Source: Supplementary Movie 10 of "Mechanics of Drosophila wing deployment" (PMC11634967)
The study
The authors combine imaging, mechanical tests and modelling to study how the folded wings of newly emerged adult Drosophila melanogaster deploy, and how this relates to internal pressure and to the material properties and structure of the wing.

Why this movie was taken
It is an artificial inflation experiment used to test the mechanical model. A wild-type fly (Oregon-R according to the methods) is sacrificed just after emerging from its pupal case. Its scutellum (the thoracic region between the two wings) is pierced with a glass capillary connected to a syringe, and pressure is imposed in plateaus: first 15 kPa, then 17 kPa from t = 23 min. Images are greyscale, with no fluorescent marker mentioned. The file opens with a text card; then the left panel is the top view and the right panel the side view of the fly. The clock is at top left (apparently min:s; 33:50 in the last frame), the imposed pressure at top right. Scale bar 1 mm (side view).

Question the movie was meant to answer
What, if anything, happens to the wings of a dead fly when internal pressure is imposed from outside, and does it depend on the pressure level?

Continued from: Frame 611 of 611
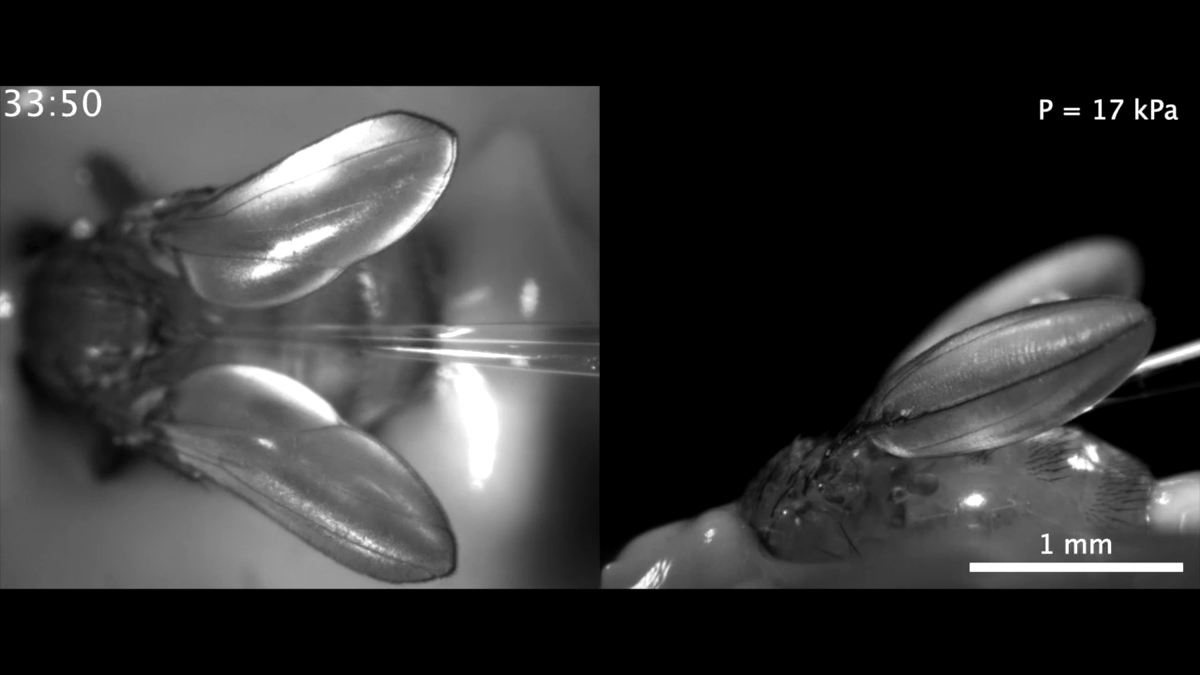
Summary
A newly emerged fly's wing is a folded sac: two epithelial sheets under soft cuticle, tied together by cell contacts braced with microtubules. Normally the fly's own hemolymph pressure deploys it; here a syringe supplies the pressure after death.

Both wings start creased (00:00). At 15 kPa the left distal fold yields after about two minutes and opens mainly by 06:50, then stalls. From 12:00 both wings move again, and the right opens by 14:10. Both then curl toward the head until 23:00, with proximal folds remaining and no ballooning evident. The curl probably means the ventral sheet lengthens more while the ties hold.

Within about ten seconds of the step to 17 kPa, a mid-blade blister parts the left sheets and spreads to the tip; the right balloons after 24:20. The sacs straighten around 25:30–26:00, then inflation spreads toward the hinge. By 33:50 both wings are nearly wholly inflated, but the margins stay joined. Ballooning implies failed dorsal-ventral links; the broken pillars themselves are not visible.

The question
The movie answers the first part clearly: imposed pressure opens a dead fly's wings without muscle activity or behaviour. Frame 103 shows the folded start, frames 153 and 181 the left wing opening, and frames 327 and 407 the right wing following and both curling. Deployment at 15 kPa stays incomplete. It also differs from life: in the authors' movies of living flies, both wings open together within about two minutes and bend down over the abdomen, and one fly does so at an internal pressure of only about 3 kPa.

Pressure dependence is answered partly. Ballooning begins almost at once after the step to 17 kPa (well developed by frame 483, nearly complete by frame 611), so the timing strongly implicates pressure. However, this is one fly, and the higher pressure always follows 23 minutes of loading after death. Accumulated weakening could have lowered the failure threshold. This movie tests no lower pressure; the authors' supplementary text reports no deployment below 10 kPa.

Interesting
1. The right wing opens about ten minutes after the left, in a similar fold order. Folding probably sets the route, while local resistance or hinge flow sets the timing. The delay is clear, its cause uncertain. Tracer beads in the injected fluid, followed into both wings across several flies, would test for unequal flow.

2. Wing movement comes in bursts although the readout stays at 15 kPa, and the body moves with it: the thorax lifts just before the first opening, thorax and abdomen settle during the stall after 07:00, and the abdomen swells abruptly at 12:00 and slightly at 20:00. Uneven fluid delivery therefore probably drives much of the pattern, for instance through leakage or a partly blocked capillary, with tissue creep adding to it. I am confident of the match in timing, less of its cause. A second pressure probe in the thorax would test it; fresh flies held longer at 15 kPa would test for late failure.

3. Ballooning starts near mid-blade at the bend, runs first to the tip and only later to the hinge, held meanwhile at a scalloped edge, while the margin stays joined. The curl may load links most at the bend, with veins or creases slowing the front; this is moderately likely. Imaging labelled microtubules and integrins during inflation, or in flies with weakened adhesion, would test it.

